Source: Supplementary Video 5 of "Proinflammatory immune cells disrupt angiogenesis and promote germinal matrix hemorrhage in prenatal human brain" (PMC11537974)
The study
The authors examine how immune cells of the prenatal human and mouse brain interact with developing blood vessels, and how this relates to germinal matrix hemorrhage in preterm infants.

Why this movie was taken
It belongs to an in vitro angiogenesis assay. Human umbilical vein endothelial cells (HUVEC, 20,000 per well) were seeded on Matrigel in a 96-well plate, in growth medium containing VEGF and IGF-1. CD45+ immune cells, sorted from human brain at 20-23 gestational weeks, were added at the same time (10,000 or 20,000; the file does not say which). Other movies show HUVEC alone, or with CD45+ or CD45- cells from 14-19 weeks. Single panel, greyscale transmitted light, 4x objective on an Incucyte; no colour marker is evident in the first and last frames, so the two cell types are not labelled apart. Printed clock 0 to 2 days, 290 frames, so about 10 min apart. Field 4.34 x 3.25 mm; scale bar 1 mm.

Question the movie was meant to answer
How do endothelial cells arrange themselves over two days when these immune cells are present, and does any arrangement change or last?

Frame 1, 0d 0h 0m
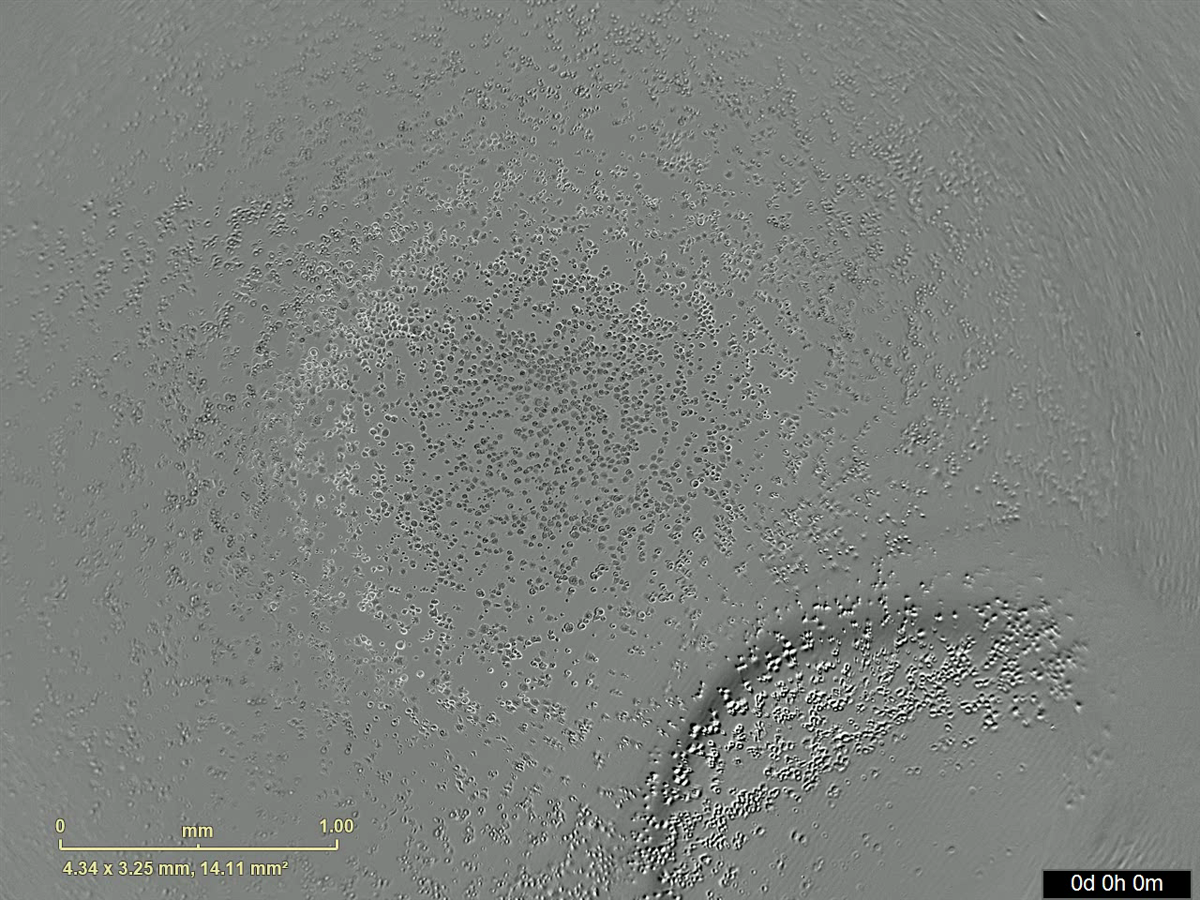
Endothelial cells from umbilical vein are resting on a basement membrane gel rich in laminin and collagen IV, mixed with CD45+ immune cells from second-trimester human brain. In other HUVEC-on-Matrigel assays, endothelial cells bind the matrix through integrins, spread, pull on the soft gel and on one another, and within hours align into cords that enclose cell-free meshes. VEGF and IGF-1 support their survival and motility. Such networks are reported to be formed by 16 h and to become unstable and disintegrate after 24 h (PMC9600603). The CD45+ fraction probably contains microglia along with monocytes, neutrophils or lymphocytes; their cytokines, proteases or direct contact could stabilise cords or hasten their collapse. This movie tests which outcome follows, though only comparison with HUVEC alone can assign it to the immune cells.

At time zero no network exists. Nearly all cells are still round, single or in small chance clusters, without evident elongation or cords, as expected of cells that have settled but barely engaged the matrix. They look densest in the middle of the field and beside a curved rim, which could be a step in the gel or a bubble over the cells, with bare gel beyond it. This uneven seeding may bias where cords form. Without labels, the round cells cannot be confidently assigned to either population.

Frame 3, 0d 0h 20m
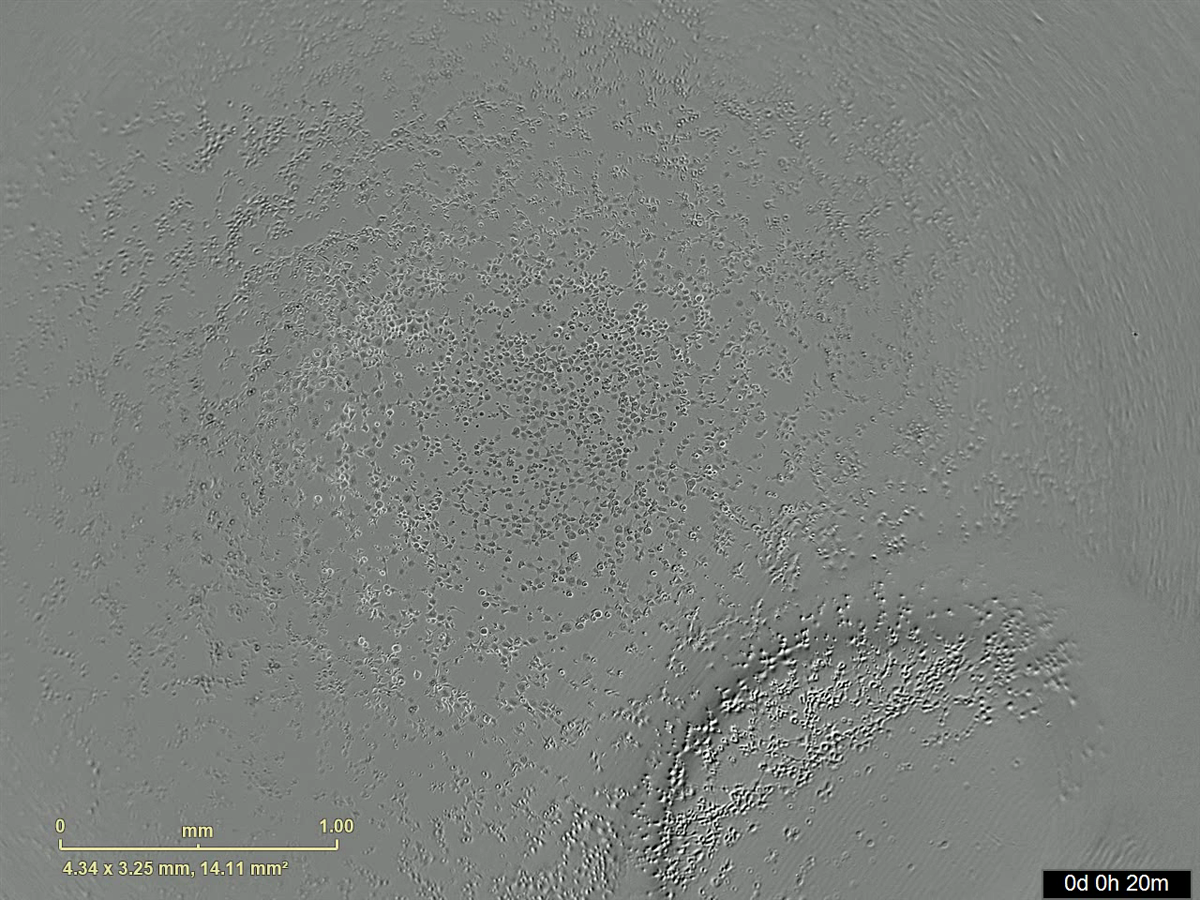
The cells are starting to grip the matrix. Many that were smooth and round at time zero now have angular outlines with short, pointed extensions, most clearly at the edges of the dense central patch and in the cell-rich band inside the curved rim. At ten minutes the change is slight; by twenty it is widespread. Probably, integrins binding laminin and collagen IV are activating Rac- and Cdc42-driven actin assembly, pushing out protrusions that test the gel and touch neighbours. Most of these cells are likely endothelial, though adherent microglia or monocytes could extend processes just as quickly, and the cells still round may be immune cells or slower endothelial cells.

Neighbours now touch in small groups and short, ragged chains, with little travel so far, so the uneven seeding pattern persists and no closed meshes exist. The rim's shading has softened, perhaps because the gel is relaxing as it warms or because focus shifted; cell traction cannot be inferred from it.

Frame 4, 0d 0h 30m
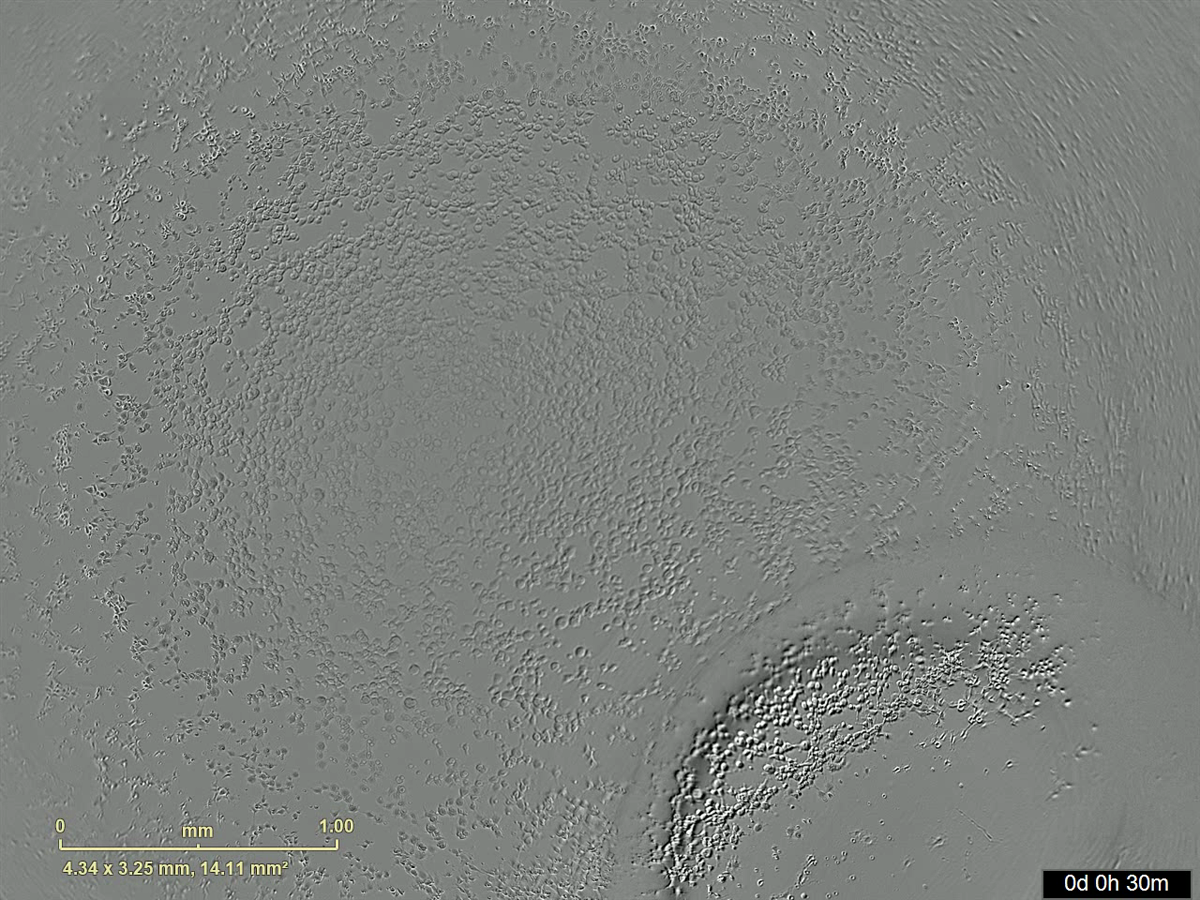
The cells are probably still attaching and spreading, with no resolvable step toward a network in these ten minutes. The focal plane has moved, so the apparent return of central cells to smooth, round outlines should not be read as retraction. Where focus is now sharp, in the outer cells around the central area and along the inner edge of the rim's cell band, many cells are angular with short processes and touch in small clusters or ragged chains. Early spreading is therefore not confined to the centre, though these cells may have started earlier, unseen.

Because the sharp zone is now a ring, the gel surface probably curves, placing cells at different heights. That curvature could bias where cells gather and pull. The outer cells also look more abundant than before, so the earlier impression that cells were densest centrally was partly a focus effect. No long cords or closed meshes exist, and immune cells cannot be told from endothelial cells.

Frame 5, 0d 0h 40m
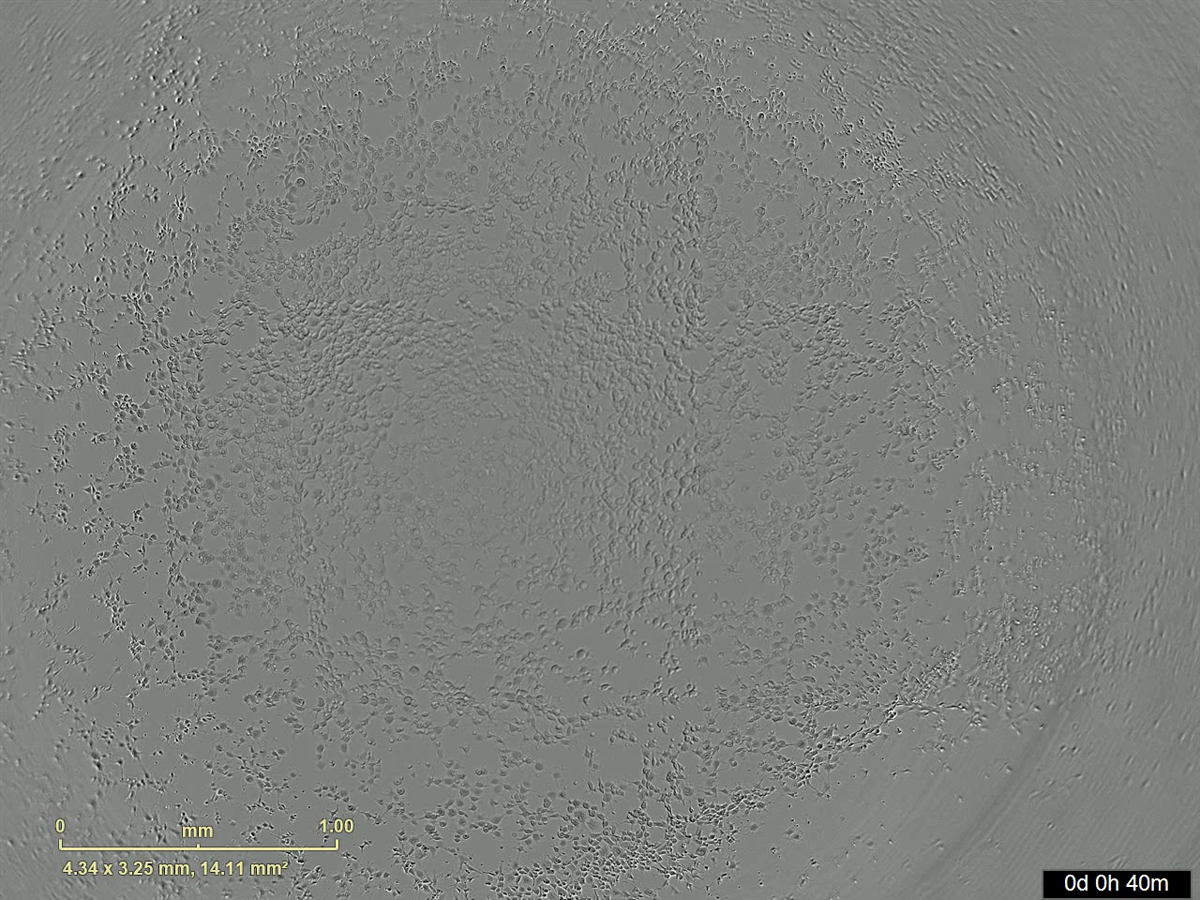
Endothelial cells are probably beginning to elongate and link end to end, the first step from loose clusters toward cords. The clearest case borders the bare gel, where tapered cells with thin processes form a short, branched chain. The same row of touching cells was already there at 30 minutes, when most looked round and swollen and only a few were drawn out, so the cells are changing shape more than place. Part of the contrast is optical, because the curved rim has vanished and focus has changed, so the speed of spreading cannot be read from this interval.

Since the rim disappeared within ten minutes, it was probably a bubble or fluid interface over the cells. The sparse zone beyond it persists, so that cell shortage is real, and chains there may be favoured because edge cells have neighbours on one side only. Elsewhere, many outer cells are angular and touching, but no closed meshes exist. Any immune cells within the chain remain unidentifiable.

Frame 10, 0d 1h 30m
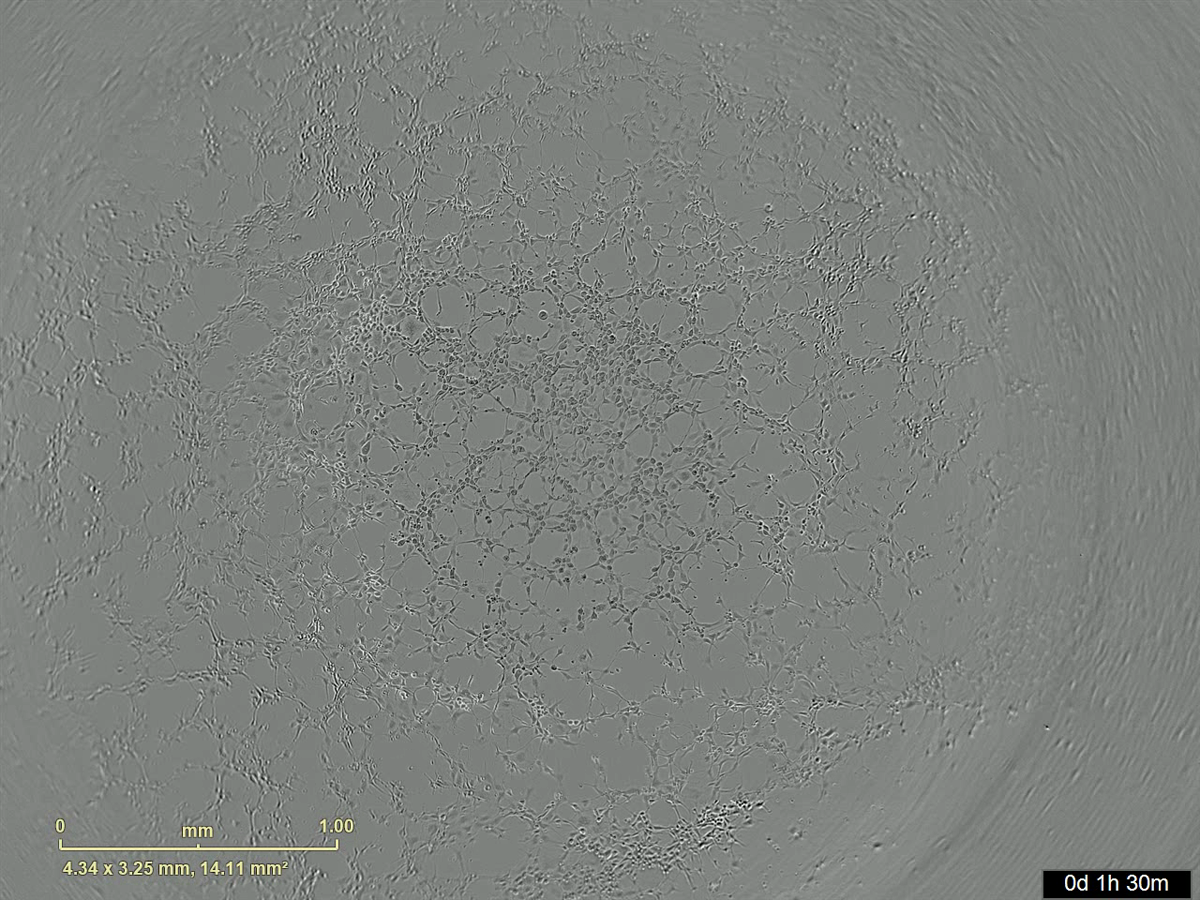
Endothelial cells are now joining into a primitive network, with many elongated cells meeting end to end around small cell-free spaces. Focus jumped in this interval, but matched views at 1h 10m and 1h 30m show real progress: separate bodies and short chains in the centre become longer, thinner links enclosing clearer, often incomplete meshes roughly 0.1-0.2 mm across. The start cannot be timed, because central cells were poorly focused before 1h 10m.

Probably, actomyosin pulling through integrins strains the gel, and cells elongate along the tension lines toward neighbours, where VE-cadherin contacts could hold them. Short rearrangements suffice; no long-range migration is evident. Most strands are still one or a few cells wide, and cells remain crowded at junctions, so these are early cords, not demonstrated hollow tubes.

Linking across the centre weakens my earlier suggestion that the bare-gel edge favours chains. Scattered round cells could be immune cells or unspread endothelial cells, so an immune contribution cannot be judged.

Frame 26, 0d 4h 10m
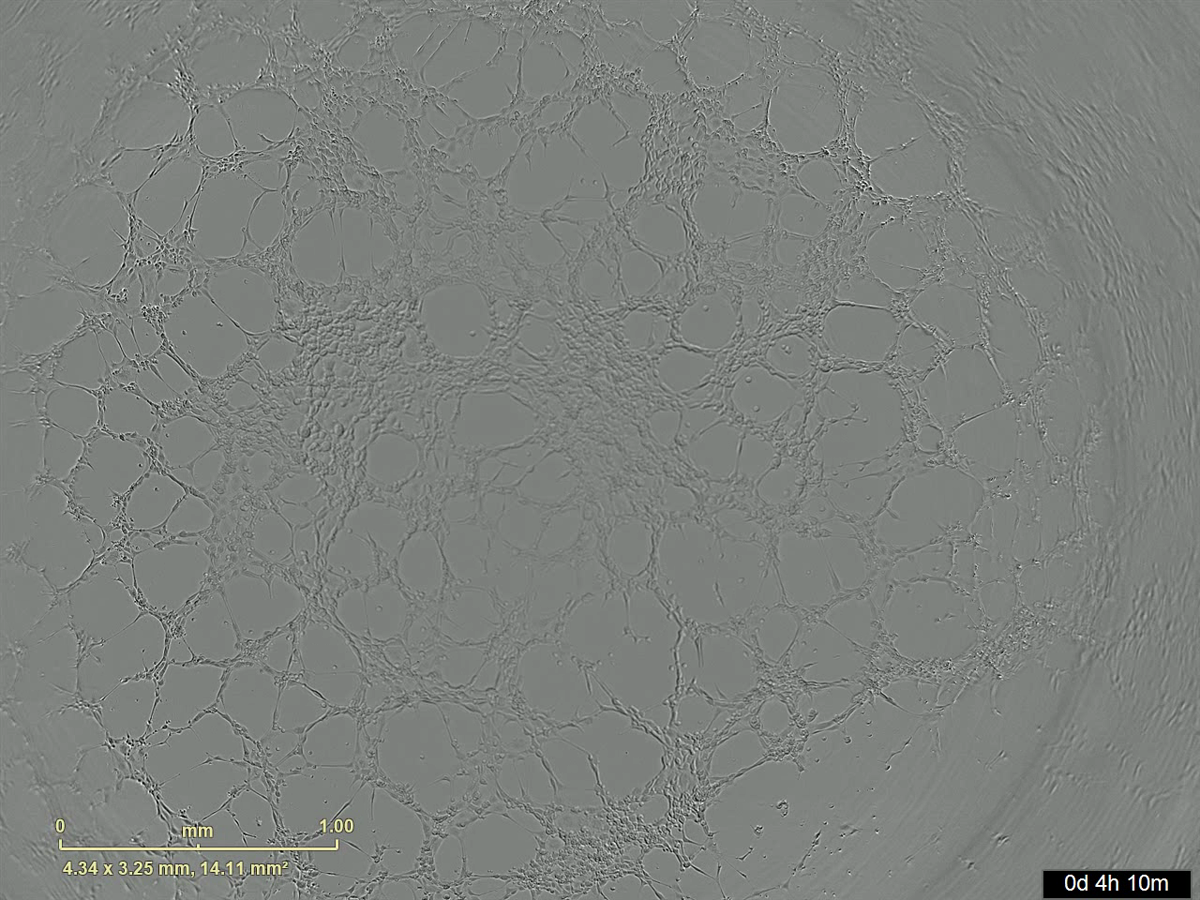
The endothelial cells have consolidated their loose links into a connected network of cords spanning most of the seeded area. They are clearing the spaces between cords, so many meshes are now rounded and about 0.2-0.4 mm across. In matched focus, one mesh beside the dense central-left patch persists from 2h 20m to 3h 40m, widening and rounding as its bordering cells crowd into a continuous rim. Most of this clearing is evident by 2h 50m, and change is slower afterward.

Probably, actomyosin traction draws cells and gel into the cords, while tension along the rims smooths the openings. Thin strands still cross some meshes. Crowded central cells remain in broad, cobblestone-like sheets, perhaps because there are too many to resolve into narrow cords, while the sparse outer gel stays without a network. The softer centre at 4h 10m is defocus, not collapse.

Isolated round cells in some meshes could be immune cells or unincorporated endothelial cells, so immune influence remains untested.

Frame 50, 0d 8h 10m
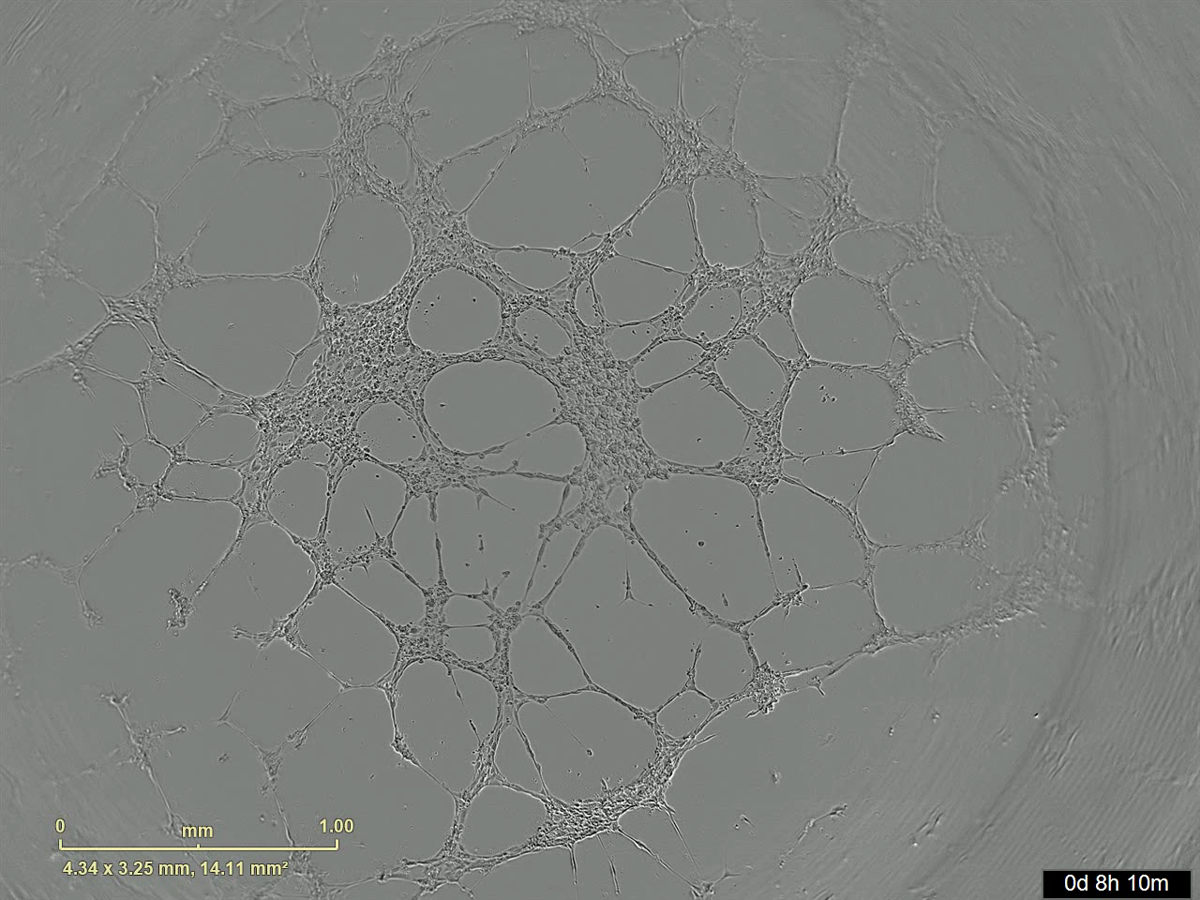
The endothelial network is coarsening: cells withdraw from weak links and gather into fewer, thicker cords and nodes. Below the dense centre, from 4h 50m onward, thin cross-strands detach one after another, leaving loose tapering ends, and neighbouring meshes merge. Many openings now span about 0.4-0.7 mm. Two small meshes shrink instead: one on the right side of a central sheet has closed by 7h 30m, and one at its lower end falls from about 0.2 to 0.1 mm, while that sheet narrows into a compact column.

Probably, actomyosin tension pulls strands apart where adhesion is weakest, and the freed cells retract into well-anchored junctions. The lower-left periphery is already failing: blunt stumps stand where a connected network stood at 4h 10m, and its outer cluster is held only by a thin chain. This could be traction toward the centre, poor anchorage or cell death.

The earlier slowing was therefore not a plateau, and crowding did not prevent the sheets from condensing. In the largest mesh below the centre, one cell with several processes has hung by a fine thread from the cord above since about 4h, so at least this solitary cell was probably part of the network. Other small round bodies could be immune cells or dying endothelial cells, so neither stabilisation nor hastened collapse can be assigned to CD45+ cells.

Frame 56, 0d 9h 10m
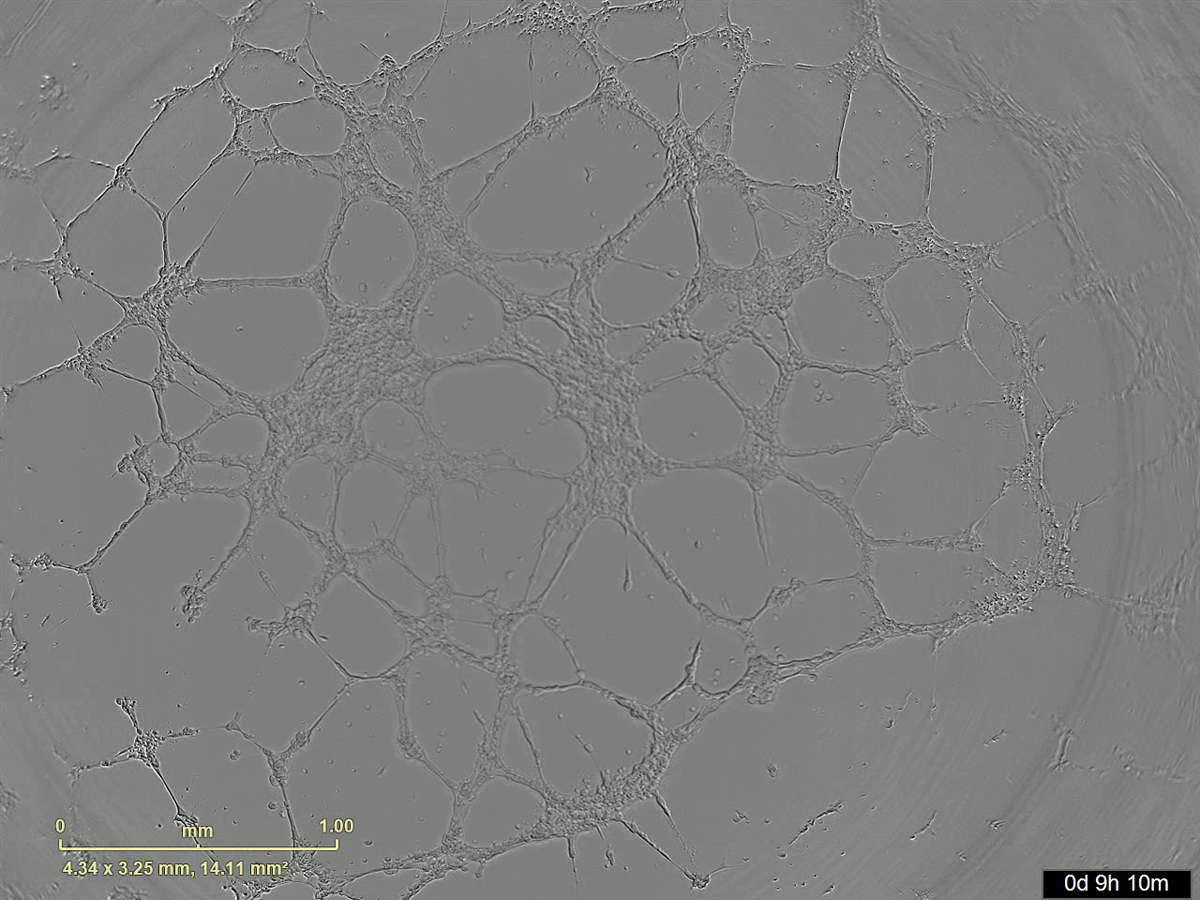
The endothelial network mostly holds its shape over this hour while its weakest links thin, part and re-form. Between 8h 10m and 9h 0m, in comparable focus, the central sheets, major nodes and most large meshes barely move, so tension along the thick cords is probably near balance. Thin links are less settled. Right of the lower centre, the body of a strand tapers out above the node below it, but a fine thread still joins them, so the meshes on either side stay separate. A side strand from that node opens a gap by 8h 40m and is bridged again by 9h 0m, and a loose tip nearby regains a thin link to the cord above. Such links have few cells and contacts to share the load, so they probably stretch to threads that cells can refill.

The smallest mesh, at the lower end of a central sheet, almost fills in. The central softening at 9h 10m is defocus, not thinning.

With the periphery sharp, the lower-left cells form a star-shaped cluster joined by thin chains to the main network, although real gaps and blunt stumps remain.

Unlabelled round bodies persist in the meshes, giving no basis for crediting immune cells with this stability.

